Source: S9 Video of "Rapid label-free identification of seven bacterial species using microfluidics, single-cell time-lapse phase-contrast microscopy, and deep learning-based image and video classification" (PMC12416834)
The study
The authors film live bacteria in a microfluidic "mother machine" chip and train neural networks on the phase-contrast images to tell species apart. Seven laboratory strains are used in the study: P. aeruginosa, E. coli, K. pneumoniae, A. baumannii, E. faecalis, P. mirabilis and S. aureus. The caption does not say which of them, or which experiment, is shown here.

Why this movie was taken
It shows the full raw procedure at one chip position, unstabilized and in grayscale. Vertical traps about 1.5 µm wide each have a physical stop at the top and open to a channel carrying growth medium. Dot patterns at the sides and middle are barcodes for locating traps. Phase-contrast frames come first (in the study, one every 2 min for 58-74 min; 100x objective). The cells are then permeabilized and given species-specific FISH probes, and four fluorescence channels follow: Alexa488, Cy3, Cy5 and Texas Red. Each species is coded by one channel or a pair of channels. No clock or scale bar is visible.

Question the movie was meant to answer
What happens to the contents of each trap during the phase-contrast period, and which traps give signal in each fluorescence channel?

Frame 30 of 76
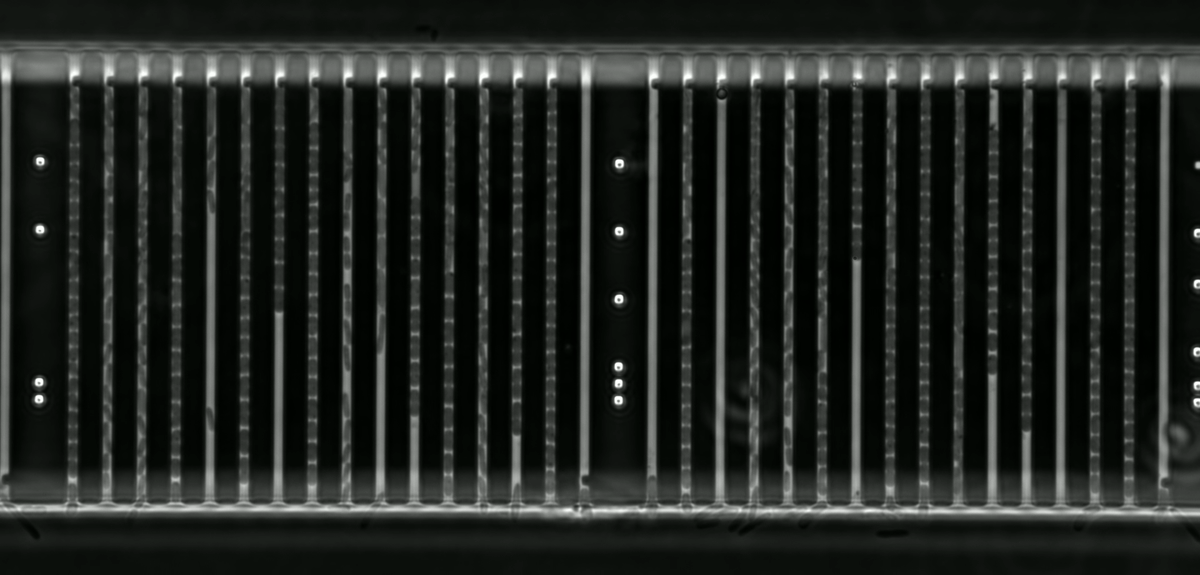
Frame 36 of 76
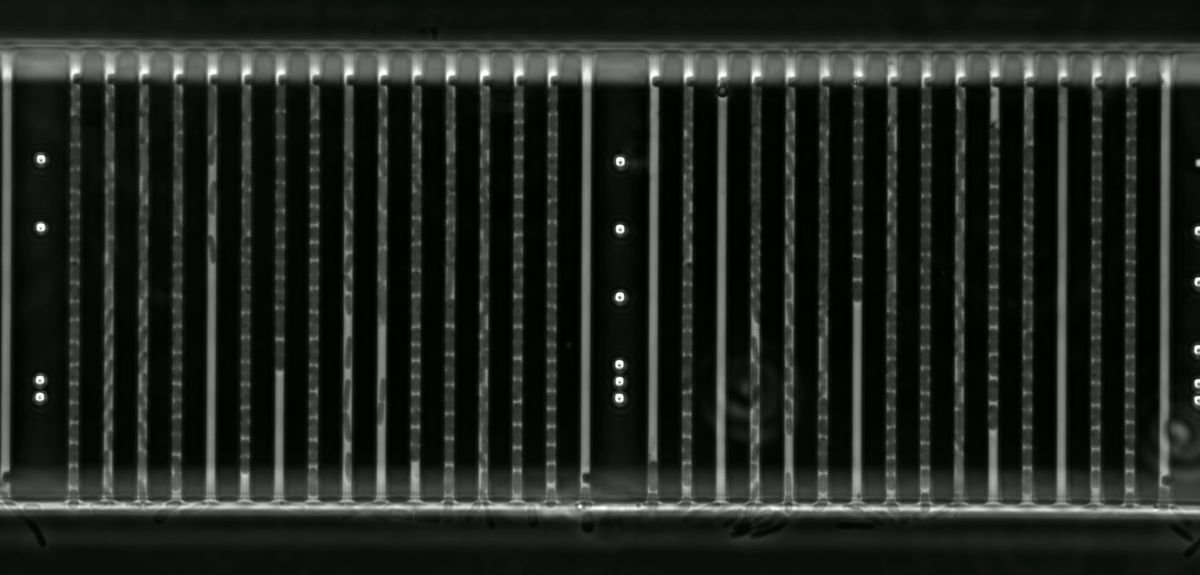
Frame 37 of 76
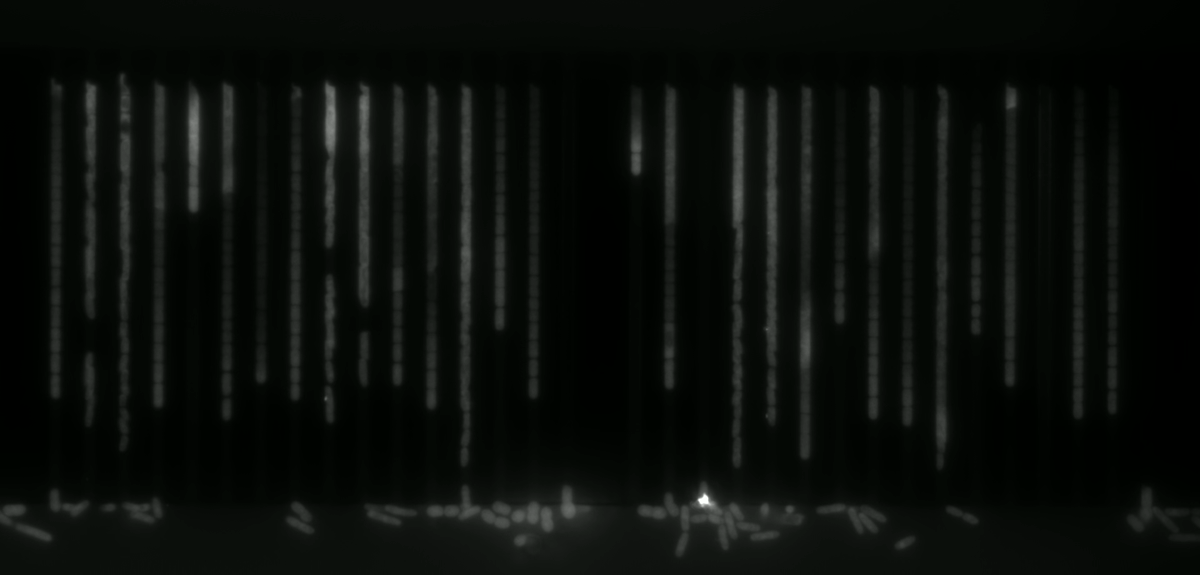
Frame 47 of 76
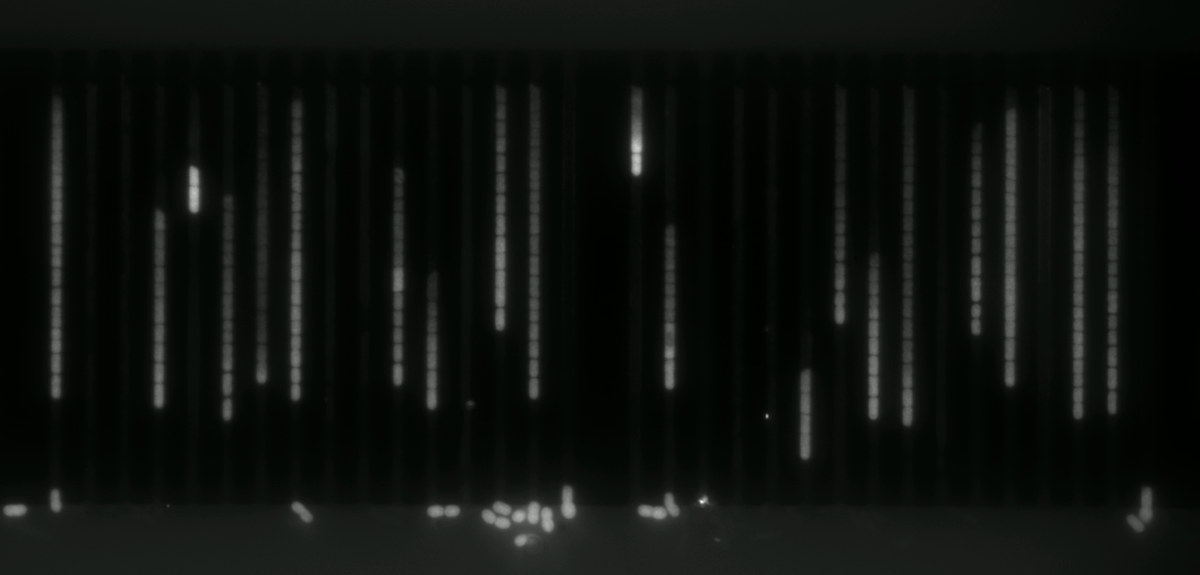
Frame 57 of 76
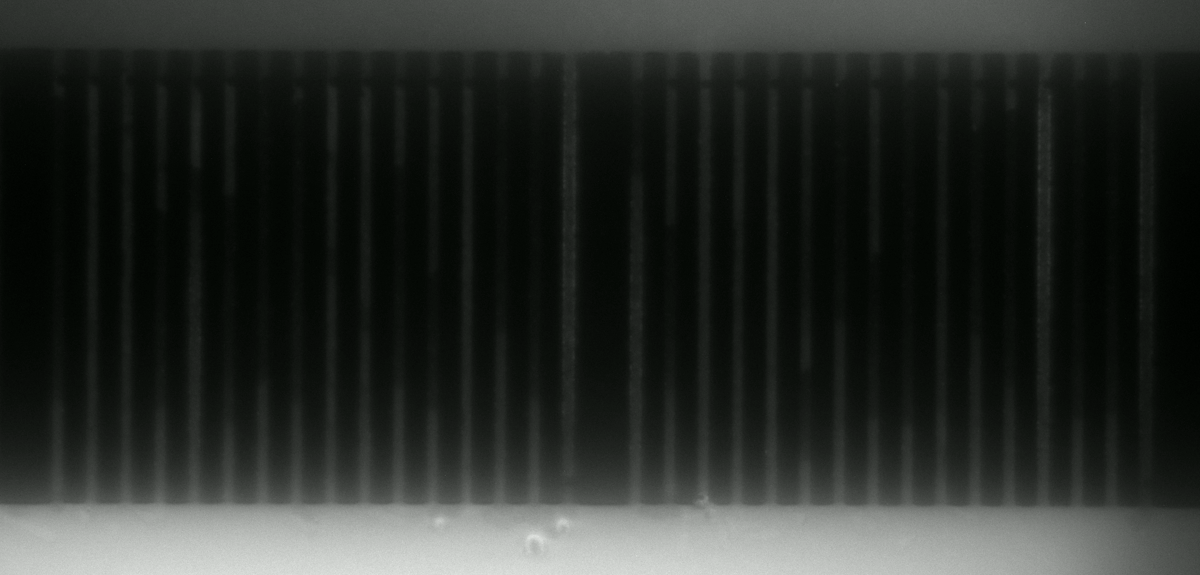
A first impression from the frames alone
Filled broad columns end at nearly one common depth after probing, which may mean roughly one-quarter axial shrinkage after extra unfilmed growth rather than expulsion alone. Seen: columns that filled their traps at frame 36 mostly end close together at about three-quarters of trap depth in Cy3, although they differ in slim-segment content. By eye, the spacing between broad-cell junctions also looks shorter in fluorescence than in late phase contrast, and several inner slim segments look shorter too. Inference: random loss of end cells should leave scattered lengths, whereas shrinkage of full columns gives one common endpoint. The earlier notes rejected shrinkage because two unfilled columns were 7-13% longer. Roughly 20 min of further growth at the measured 35-40 min doubling (about 1.4-fold), then shrinkage to about three-quarters, would give nearly that result. This weakens the notes' argument and matters for matching live cells to FISH cells. Bodies in the channel and one unfilled column that became much shorter show that some expulsion also happened.

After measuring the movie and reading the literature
Stained bacterial columns differ from their live columns
Between the last live image and the stained image, full traps lost their outermost bacteria and the inner thin-cell segments became shorter; unfilmed growth followed by shrinkage would explain most of this, but no image was taken in between and the paper already suggests shrinkage and a time lag.

The decisive test cannot be run: no image lies between the last live frame and the stained stills, so neither growth, contraction nor escape was seen. The two substitute tests, cell counts and cell width, were uninformative. What follows comes from one position and one before/after comparison.

The first reader's observation holds. Twelve of 14 full or nearly full broad-ended columns end at rows 385-425 in Cy3, about three-quarters of trap depth; one ends much shallower and one deeper.

To ask whether columns shrank or lost cells, I matched live cell junctions to stained septa. The right live pattern was best for 7 of 7 all-broad traps, or 6 of 7 in the reverse direction; in a wider fit, 13 of 18 traps beat their mismatches. Two unfilled columns mapped to their true tips. In 10 of 10 full traps that passed, the stained end mapped short of the mouth, so outer cells are missing. Surviving broad stretches have net ratios of 1.01-1.21. Thus the live columns did not simply shrink by a quarter.

Nor is loss enough. In 7 of 7 mixed traps the slim-broad boundary moved inward, with slim segments at 0.72-0.90 of their live length. Losing cells from the open end cannot do that, although one isolated slim pair did not shorten.

Growth followed by contraction remains the best single account, at about 55%. In five selected, mainly broad traps it would need 1.39-fold growth, about 18 min, then contraction to 0.77. The product matches two unfilled columns, but that confirms only the net ratio. Evidence against it: cutoffs over all ten matched full traps scatter by 44 px; three of five unfilled or nearly full columns shortened; and traps 518, 994 and 824 miss the predicted end. Division without elongation plus flow-driven loss, with slim cells repacking or shrinking separately, remains a serious rival at about 30%.

The source paper already says that live and stained columns can be misaligned, perhaps from shrinkage and a time lag. Its Fig 2, by eye, shows an unfilled column of similar length with denser septa. I viewed only three S1 Appendix pages, and S15-S18 Figs were unavailable. The data-source protocol uses formaldehyde, ethanol and lysozyme. S1 and S4 contain no fluorescence.

The effect is real but is sample preparation, largely anticipated by the authors. What is added is a measurement, and one practical point: match stained to live cells by pattern, not by rank from the outer end.

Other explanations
1. Pure shrinkage of frame-36 columns without loss: under 5%. The retained-all alignment fails in full traps and 279 and 857 did not shorten. It cannot be excluded in trap 246, where both fits give r 0.56.
2. Pure expulsion, lengths unchanged: about 5%. It does not move 7 of 7 inner boundaries inward.
3. Little growth, division without elongation, loss of outer cells by flow, with slim cells repacking, leaking past the stop or shrinking alone: about 30%. It fits broad net ratios near 1.0-1.1, the scatter in cutoffs, and 518 and 994; it gives no reason for 12 of 14 clustered ends and needs a separate cause for the slim segments.
4. Registration or scale artefact: under 3%; tops, mouths and pitch agree and two unfilled columns map to their tips.
5. Undetected dim outer cells: under 3%; Cy3 is generally brightest at outer ends and bodies lie in the channel.

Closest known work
Nearest: PMC12416834 (source, opened): names shrinkage and time lag as possible causes; what is left is only the measurement at one position - outer-cell loss, inner-segment shortening and junction matching.
PMC9584937 (data source, passages opened): formaldehyde 4 min, 70% ethanol 4 min, lysozyme 3 min, 60 min combinatorial hybridization; no match to 'shrink'.
PMC10681317 (four-species predecessor, passages opened): same workflow; no match to 'shrink' or 'misalign'.
PMC5658705 (in situ genotyping, passages opened): genotype read from position after fixation; returned passages report no column shortening.
PMC5979007 (permeabilization for PNA-FISH, opened): no match to shrink, cell size or dehydration.
Shrinkage of cells by fixation and alcohol is general knowledge. Five searches gave no per-column measurement of this kind.

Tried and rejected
Cell counts: ratio 0.93-1.50 with threshold, not used. Width: Cy3 9-10.5 px exceeds the phase lumen 8.4-8.8 px because of blur, uninformative. Alignments of 178, 246, 415, 1026 and 1129 did not beat mismatches and were dropped from the loss count. My first cutoff, 389 +/- 17, came from five selected traps; over all ten that passed it is 401 +/- 44, so I no longer claim one sharp common cutoff. Trap 653 looked shortened but was nearly empty at frame 36 and was entered later.

